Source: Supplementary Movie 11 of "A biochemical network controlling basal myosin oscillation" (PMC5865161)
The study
The authors film the basal side of the epithelial follicle cells that surround developing Drosophila egg chambers, dissected and cultured live, and study how non-muscle myosin II and its regulators behave there over time. One tool is LARIAT, an optogenetic system in which blue light is used to trap GFP-tagged proteins in clusters.

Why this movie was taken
It is the control for the LARIAT experiment on MBS, the regulatory subunit of myosin phosphatase. The cell is wild type and does not express LARIAT (label "No LARIAT"), but receives the same kind of blue-light illumination (488 nm) during imaging. Left panel: merge, MBS-GFP green and MyoII-mCherry (tagged myosin regulatory light chain) red. Middle: MBS alone, grey. Right: MyoII alone, grey. Confocal view of the basal plane, about 1 µm beneath the basal surface; one frame every 30 s, clock in minutes from 0' to 20'. Scale bar 5 µm.

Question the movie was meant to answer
Without LARIAT, what do the level and distribution of the MBS and myosin II signals do over time under blue light?

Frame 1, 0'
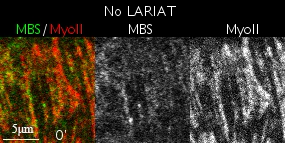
The basal surface of these follicle cells is a contractile sheet. Parallel actin bundles anchor to the matrix around the egg chamber, and myosin II pulls on them. In other studies of mid-to-late oogenesis, this basal myosin rises and falls over several minutes, squeezing the tissue around its circumference and helping the egg elongate. Its assembly depends on phosphorylation of the regulatory light chain: Rho kinase adds the phosphate, and myosin phosphatase, guided to myosin by MBS, removes it. Trapping MBS with LARIAT should therefore disturb the brake on myosin. Here no trap is expressed, so the movie tests whether blue light alone alters either protein.

At the start, myosin II is already assembled on the basal network, in roughly parallel stress-fibre-like bundles that include a broad, strong band beside an area with little myosin. MBS is much fainter and mostly diffuse, but it lines part of one myosin bundle and forms a few small puncta. Those puncta cannot be LARIAT clusters; they are probably local MBS accumulations. The phosphatase subunit thus overlaps only partly with myosin, and the strongest myosin band is not matched by equally strong MBS. One frame cannot tell whether myosin is rising, falling or steady.

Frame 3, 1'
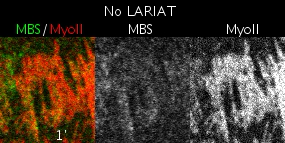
Myosin II is being recruited quickly to the basal network, taking the field into what looks like the rising phase of a contractile pulse. Within one minute, and already by 0.5', myosin fills the spaces between the bundles, so discrete fibres merge into a dense sheet and the myosin-poor area shrinks to two narrow slits. The broad band beside the sheet fills over the same minute, gaining at least as much myosin, so two adjoining regions load nearly in step. The margin on the sheet's other side stays low and even fades, which argues against a uniform brightening of the signal. Rho kinase activity probably now outpaces the phosphatase, letting more myosin assemble into filaments on the actin.

MBS does not rise clearly with it. Its line along the slit-side bundle weakens and most puncta fade, but the brightest one, at the bundle's low end, remains as a dimmer focus. Less phosphatase at the bundles could help myosin accumulate, but bleaching or a slight focus change could also dim MBS. Because no trap is present, this surge does not require MBS clustering; whether it is spontaneous or light-induced remains open.

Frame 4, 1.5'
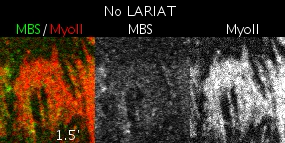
Myosin II is still loading onto the sheet's basal network at about the same rate as in the previous half minute, so the sheet has not yet peaked. Myosin becomes denser across the cap and both flanks, with the largest relative gain low on the flank that lagged, while the two myosin-poor slits stay open. Recruitment therefore spares particular stretches of the network, probably where actin or active Rho kinase is scarce. The broad band beside the sheet is still dense, but its upper part has stopped gaining, so the two regions may be about to separate in time. The sheet's upper border has moved inward and its outline is cleaner, which would fit contraction. But the slits and nearby bundles have shifted the same way, so some of this is whole-tissue movement.

MBS does not match the myosin: it stays faint and diffuse over the densest regions. The focus at the low end of the slit-side bundle persists and has moved with the tissue, and a few others lie at the field's margin. Small MBS accumulations can therefore last without the trap.

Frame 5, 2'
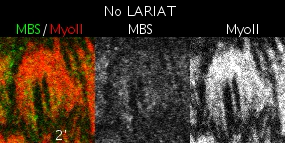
Myosin II has largely stopped spreading across the sheet's basal network and is now concentrating within it, consistent with a pulse near its peak. Myosin is densest in a cap just above the two slits, while the lower part of the sheet is patchier and the slits stay open, slightly longer and sharper. The band beside the sheet is already unloading, its dense network opening into separate bundles, and a myosin-poor gap now separates more of the sheet from it. Two regions that loaded together now diverge, so these are probably distinct contractile domains, perhaps neighbouring cells.

The sheet's upper border has moved back outward, with the slits moving by a similar amount. The inward movement noted at 1.5' was therefore mostly tissue drift, and contraction remains unproven.

MBS stays faint and diffuse. It edges up over the sheet as a whole, including the cap, but far less than myosin has. The MBS focus on the bundle beside a slit survives and travels with the tissue, whereas the brightest marginal focus fades. Blue light without the trap has produced no broad MBS clustering so far.

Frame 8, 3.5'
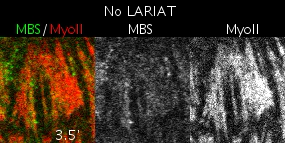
Myosin II is redistributing within the basal network, lost from one region while it builds up in another, so the pulse does not peak everywhere at once. The flank beside the slits strengthens first, by 2.5', while the cap above them is still dense. The cap then thins from 3', and by 3.5' the flank holds the densest patch. As myosin leaves the cap and the upper part of the opposite flank, separate bundles reappear and the slits extend upward; by 3.5' that flank's low end is instead gaining myosin. This refines the 2' note: only the cap was near its peak. The likely cause is local filament assembly and disassembly as Rho kinase activity shifts, though myosin flow along the network could contribute.

MBS does not accumulate in the new myosin patch. It persists along the bundle beside the slits, including its low focus, and forms a short beaded streak on a weaker bundle just outside the sheet. Phosphatase there could help keep myosin low, but this is only a correlation. Broad MBS clustering is still absent.

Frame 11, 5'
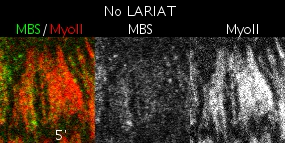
Myosin II is now holding a high level in one part of the basal network, so the pulse has settled into a local plateau while the rest of the sheet loosens. The flank beside the slits stays densest throughout. By 4.5' its lower end is thinning slightly, and by 5' the dense zone reaches further up along the tapering bundle above it. The cap bottoms out around 4', and the slits now cut up into it, leaving separate bundles. The opposite flank stays at an intermediate level, although its low end, fullest at 4'-4.5', eases by 5'. Across the gap, the neighbouring domain's upper network keeps emptying while its low band gains myosin. This fits filaments turning over at different rates along the same bundles, probably under patchy Rho kinase activity, though sliding of myosin along actin is possible.

MBS remains low and diffuse across the densest myosin. Its focus at the low end of the slit-side bundle has persisted, whereas the beaded streak outside the sheet has broken into scattered puncta and a bright marginal focus, present at 4', has dimmed. These foci thus differ in lifetime, and blue light alone still produces no progressive MBS clustering.

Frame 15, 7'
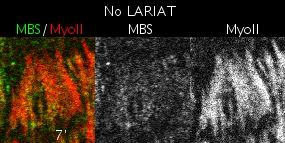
Myosin II is leaving the patch that had plateaued while it builds up elsewhere on the basal network, so the plateau was temporary and the pulse is again shifting between regions. The dense flank thins from its interior first: by 6' its strongest myosin is confined to the bundle along its outer edge, and by 7' that bundle is fading too. The opposite flank, still split into separate bundles at 6', recovers late, with a clear rise at its low end by 7'. Myosin also refills the network above the slits, closing their upper ends. Bundles just outside the sheet strengthen as well. A general loss of signal cannot explain these opposite changes; shifting Rho kinase activity probably can.

MBS shows no matching rise. A focus at the dense flank's outer edge, sharpest at 5.5', sits beside the longest-lasting myosin and is gone by 7', weakening the idea that MBS foci mark low myosin. The slit-side focus dims, and blue light still produces no broad clustering.

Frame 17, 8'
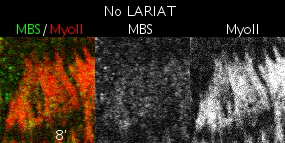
Myosin II is now surging in the domain beside the sheet, which is probably a neighbouring cell entering its own contractile pulse. At 7' this domain still held separate bundles. By 7.5' myosin fills the spaces between them, and by 8' most of its upper part is dense, a rise about as fast as its loading in the first minute. This is its second surge, about seven minutes after that first one, and this time the sheet does not load with it as a whole. A narrow myosin-poor gap persists between the two, as expected if Rho kinase activity is controlled separately on each side of a cell boundary.

The sheet keeps redistributing its myosin. The bundle along its outer edge, facing the surging domain, goes on fading, while the low end of the opposite flank strengthens sharply by 7.5' and stays dense. A patch in the interior also builds up.

Diffuse MBS edges up in the surging domain and at the low opposite flank, by a tenth or so, far less than myosin. Its small patch among the neighbouring bundles nevertheless fades as myosin fills in, and the brightest marginal focus dims. The focus below the slits persists but is weaker. Broad MBS clustering is still absent.

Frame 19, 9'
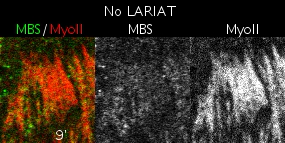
Myosin II is leaving the neighbouring domain almost as fast as it arrived, so that surge was a brief pulse. Its network is still largely filled at 8.5', but by 9' it has opened into separate bundles. The loss is mainly from between the bundles, suggesting that myosin there disassembles more readily than myosin on the thick actin cables.

Within the sheet, the low end of the opposite flank also loses myosin and splits into bundles, while the slits open upward. Meanwhile the interior patch spreads to the outer edge facing the neighbour, making this the densest region by 9'. The fading of that edge noted at 8' has therefore reversed. These opposite changes across the narrow gap argue against bleaching or defocus and fit locally shifting Rho kinase activity.

MBS does not rise with the dense patch. In the neighbour and at the low opposite flank, however, its diffuse signal, about a fifth above its level before those regions loaded, stays up while their myosin falls. Phosphatase may thus build up late in a pulse and help end it, although the change is small. The focus below the slits is sharp again by 9', and a few small foci mark the margin, but broad clustering remains absent.

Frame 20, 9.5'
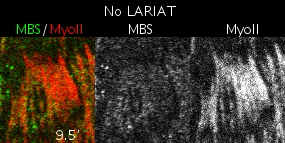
Myosin II is holding in the sheet's dense patch while it drains further from the neighbouring domain, so the two domains stay out of step. Next door, the remaining bundles look thinner and the network between them emptier, which extends the loss seen at 9'. Within the patch, myosin is starting to resolve into two dense bands, one along the outer edge and one nearer the slits, with slightly less between them. That could be early disassembly between actin cables, as in the neighbour, but the difference is still small. The upper sheet beside the patch also thins a little.

The sheet, slits and neighbouring bundles all move sideways together, so this is tissue drift; the bundle now visible at the far margin was probably carried into view.

MBS stays low and diffuse over the patch. The focus below the slits travels with the tissue and persists, while a small focus in the neighbouring domain fades. Blue light still produces no broad MBS clustering.

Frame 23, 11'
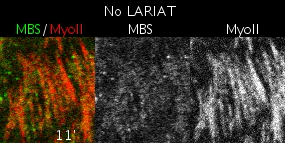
Myosin II is now leaving the sheet's dense patch, so the early split into two bands at 9.5' was the start of real disassembly. The patch is still largely filled at 10', thins between its bands by 10.5', and by 11' has opened into separate bundles. The outer-edge bundle keeps its myosin longest, as it did around 6', which again suggests that filaments on thick actin cables turn over more slowly than those in the network between them.

As the patch empties, myosin builds up on the low bundles of the neighbouring domain by 11', and the opposite flank's low end strengthens too. Drift brings more of the neighbour into view, but it cannot explain the brightening of bundles already visible. These regions are therefore reloading out of step with the patch, probably through local Rho kinase activity.

MBS does not increase as the patch loses myosin, so this disassembly needs no visible phosphatase accumulation. The focus below the slits fades, while two small foci appear among the upper neighbouring bundles by 10.5' and persist, without broad clustering.

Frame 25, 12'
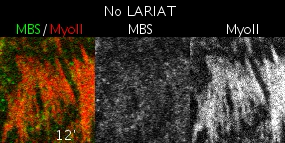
Myosin II is surging onto the basal network again in both domains, the neighbour leading the sheet by roughly half a minute. At 11.5' myosin fills the spaces between the neighbour's bundles while the sheet still shows separate ones; by 12' the sheet's upper and middle network has filled too. This is the neighbour's third loading, about four minutes after the last and eleven after the one in the first minute, so its pulses recur without an even spacing. The domains are now nearly in step, as they were at the start, so the offset seen at 8' is not fixed. They may share a mechanical or signalling cue, or the overlap may be chance.

The narrow gap stays empty, one slit and the sheet's low corner remain myosin-poor, and the outer-edge bundle weakens slightly as the interior fills. Uniform brightening would not do this; local assembly under renewed Rho kinase activity probably would.

MBS shows no comparable rise and no new focus on the loading networks. The upper neighbouring foci weaken markedly by 12' and the marginal ones dim, so they were transient; a small focus shift could contribute. Blue light still produces no broad clustering.

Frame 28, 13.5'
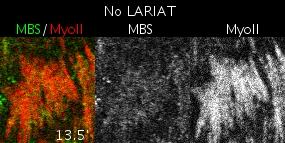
Myosin II is draining from the neighbouring domain again while the sheet goes on loading, so their near-synchrony at 12' was brief. The neighbour's network is still filled at 12.5', thins by 13' and opens into separate bundles by 13.5'. This surge therefore lasts about two minutes, much like the one at 8', and again the bundles keep myosin longer than the network between them.

In the sheet, myosin becomes denser in the interior beside the gap and on the opposite flank, and the remaining slit shortens as its upper end fills. The low corner stays myosin-poor. Tissue drift cannot produce opposite changes across the gap; separate local control of Rho kinase in each domain probably can.

Diffuse MBS in the neighbour climbs to about a fifth above its level before the surge and is at its highest around 13', when myosin is already leaving. That repeats the late rise of the 8' pulse and fits phosphatase helping to end a pulse, though it is a small change and only a correlation. Bright foci reappear by 13' at the margin outside the sheet, where myosin is low, and sharpen by 13.5'. They form without the trap and remain few and local, not broad clustering.

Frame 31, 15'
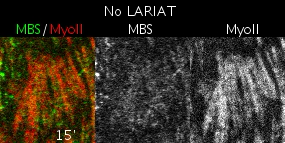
Myosin II is now draining from the sheet, ending the loading phase that began around 12', roughly a minute after the neighbour began to unload. The interior is still filled at 14'. By 14.5' it thins, leaving myosin strongest along the outer-edge bundle facing the gap and at the low end of the opposite flank. By 15' both of these have weakened too, separate bundles run through the interior, and the slit reaches further up. The network again empties before the cables, probably as local Rho kinase activity falls and phosphatase activity prevails. The neighbour goes on losing myosin as well, including from its low band, so this time no opposite change rules out some focal shift or bleaching, although the uneven loss favours real disassembly.

MBS over the sheet does not change in level, but it becomes grainier, with a small focus low in the sheet at 14.5' and short streaks by 15', including one near the gap. Phosphatase may be joining the bundles as myosin leaves, or a focus change may have sharpened it. The bright marginal foci at 15' were at least partly carried into view by a sideways jump of the tissue; MBS still shows no broad clustering.

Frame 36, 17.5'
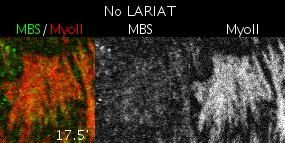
Myosin II is surging back onto the sheet's basal network, roughly five minutes after the last loading phase began, so this domain too pulses repeatedly. The sheet first keeps draining to a low around 15.5'-16', with separate bundles and long slits. Myosin begins refilling the interior by 16.5', and by 17.5' it merges most bundles and nearly closes the remaining slit. This recovery means bleaching cannot explain the loss seen at 15'. The neighbour starts to refill by 17' and strengthens mainly between 17' and 17.5', both in its upper network and in the band beside the low corner, so this time the sheet leads by about half a minute. The gap and low corner stay myosin-poor, which favours local assembly, probably driven by renewed Rho kinase activity, over a general brightening.

MBS remains grainy over the low interior and near the neighbouring bundles while myosin is low, then becomes smoother as myosin loads, without losing overall signal over the sheet. Its texture has changed more than its amount, which could reflect phosphatase spreading off the bundles or a slight focus change. A few marginal foci persist, and blue light still causes no broad MBS clustering.

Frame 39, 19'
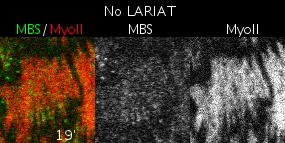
Myosin II completes another surge in the neighbouring domain while the sheet holds its load, so the sheet did lead this round. By 18' myosin already fills most of the neighbour, with only its uppermost bundles still separate; by 18.5' it fills between these, and by 19' it forms a continuous dense band. This is the neighbour's fourth loading. Its peaks fall near 1', 8', 12' and 19', so the pulses recur at intervals of roughly seven, four and seven minutes without a fixed period. The lead has also switched since 12', which argues against one domain always triggering the other. The sheet stays filled, with only small shifts in density. The gap and low corner remain myosin-poor, again pointing to local assembly, probably through Rho kinase.

MBS shows no clear rise with this surge, unlike the small late rises after the neighbour's previous two. It forms short streaks among the sheet's low bundles by 18.5', still present at 19', while the sheet is loaded; this weakens the 17.5' suggestion that phosphatase leaves the bundles as myosin loads. Marginal foci come and go, without broad clustering.

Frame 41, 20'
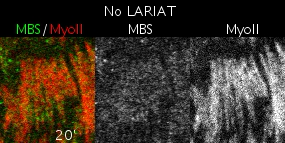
Myosin II is starting to leave both domains, so this loading phase is ending nearly together on the two sides of the gap. Both networks are still largely filled at 19.5'. By 20' dark slits separate bundles through the sheet's lower and middle interior, and the neighbour's upper bundles stand apart again. The sheet's upper region beside the gap and the neighbour's low band stay dense, and this uneven loss favours local disassembly over bleaching, probably as phosphatase again outpaces Rho kinase.

MBS shows no surge as myosin unloads. It stays grainy over the low interior, and a few marginal foci remain. It is also dimmer in the low corner and faintly along the gap, so its diffuse pool partly follows the myosin domains.

Over 20 minutes without the trap, myosin keeps pulsing without lasting gain or loss. Across the sheet, diffuse MBS rises and falls with it by only about a tenth, at the same time or up to half a minute later, and MBS shows neither a lasting change in level nor broad clustering. Without a dark control, subtler effects of light on pulsing remain untested.

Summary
Follicle cells carry parallel basal actin bundles on which myosin II assembles and disassembles. From other work, Rho kinase favours assembly by phosphorylating the regulatory light chain, and MBS-containing phosphatase reverses this. Here, myosin began mainly on separate bundles (0') and filled the sheet's network within a minute. It then shifted between regions: a dense flank at 3.5'-5' gave way to an interior patch that was densest at 9'-9.5' and opened into bundles by 11'. The sheet reloaded from 12' to 14', drained to a low at 15.5'-16', refilled by 17.5' and began to thin by 20'. Across a narrow gap, a neighbouring domain, probably another cell, was loaded at 0.5'-1.5', 7.5'-8.5', 11.5'-12.5' and 17.5'-19.5'. MBS stayed faint and mostly diffuse, with a few foci. Its diffuse level followed myosin only weakly, by about a tenth across the sheet and about a fifth in some regions, often slightly late. Shifting Rho kinase activity is the likely driver but was not imaged. Contraction was not established, because tissue drift moved the borders.

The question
Without LARIAT, MBS stays low and mostly diffuse under blue light. It forms occasional foci, one lasting about eleven minutes, but never clusters broadly (0', 3.5', 9', 13.5', 20'), and its overall level neither builds up nor declines appreciably. In the paper's companion movie with the trap (Movie 12), foci are present from the first frame, roughly double in number and grow brighter. Here MBS's early line along one bundle fades, perhaps partly through bleaching or focus change. Myosin repeatedly rises, falls and redistributes, with no progressive accumulation or loss; because the movie starts low and ends partly loaded, comparing only 0' with 20' would mislead. The movie answers the descriptive question clearly for this field. It answers only partly whether light is harmless: there is no dark control, and both domains surged together just after imaging began. Myosin also pulses in the paper's wild-type recording without the added blue-light protocol (Movie 3), so pulsing does not depend on that protocol.

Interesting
The domains load together at the start, then pulse separately, and their lead switches: the neighbour leads at 11.5', the sheet at 16.5'-17'. This could mean local Rho control with weak or variable coupling. I am fairly confident of the asynchrony but not of the coupling. Membrane and Rho-activity markers, long recordings and laser cuts would test it.

Myosin usually empties from between bundles before leaving them (9', 11', 13.5'). Filaments on thick cables may turn over more slowly, or may simply start more abundant; basal F-actin itself pulsates with myosin in these cells (PMC4759631), so actin loss could contribute. I am moderately confident; photobleaching recovery in each place, with an actin label, would test it.

Diffuse MBS peaks about when myosin does or up to a minute or so later, notably in the neighbour around 8.5' and 13', but not clearly at 19'. Phosphatase recruited late could act as delayed negative feedback, or MBS may simply follow its substrate; its activity may also be controlled by phosphorylation. I am moderately confident of the weak coupling and have low confidence in the mechanism, because the signal is faint. Phospho-MBS and phospho-myosin staining, phosphosite mutants and brighter, focus-corrected recordings of many cells would test it; adhesion markers could identify the foci.

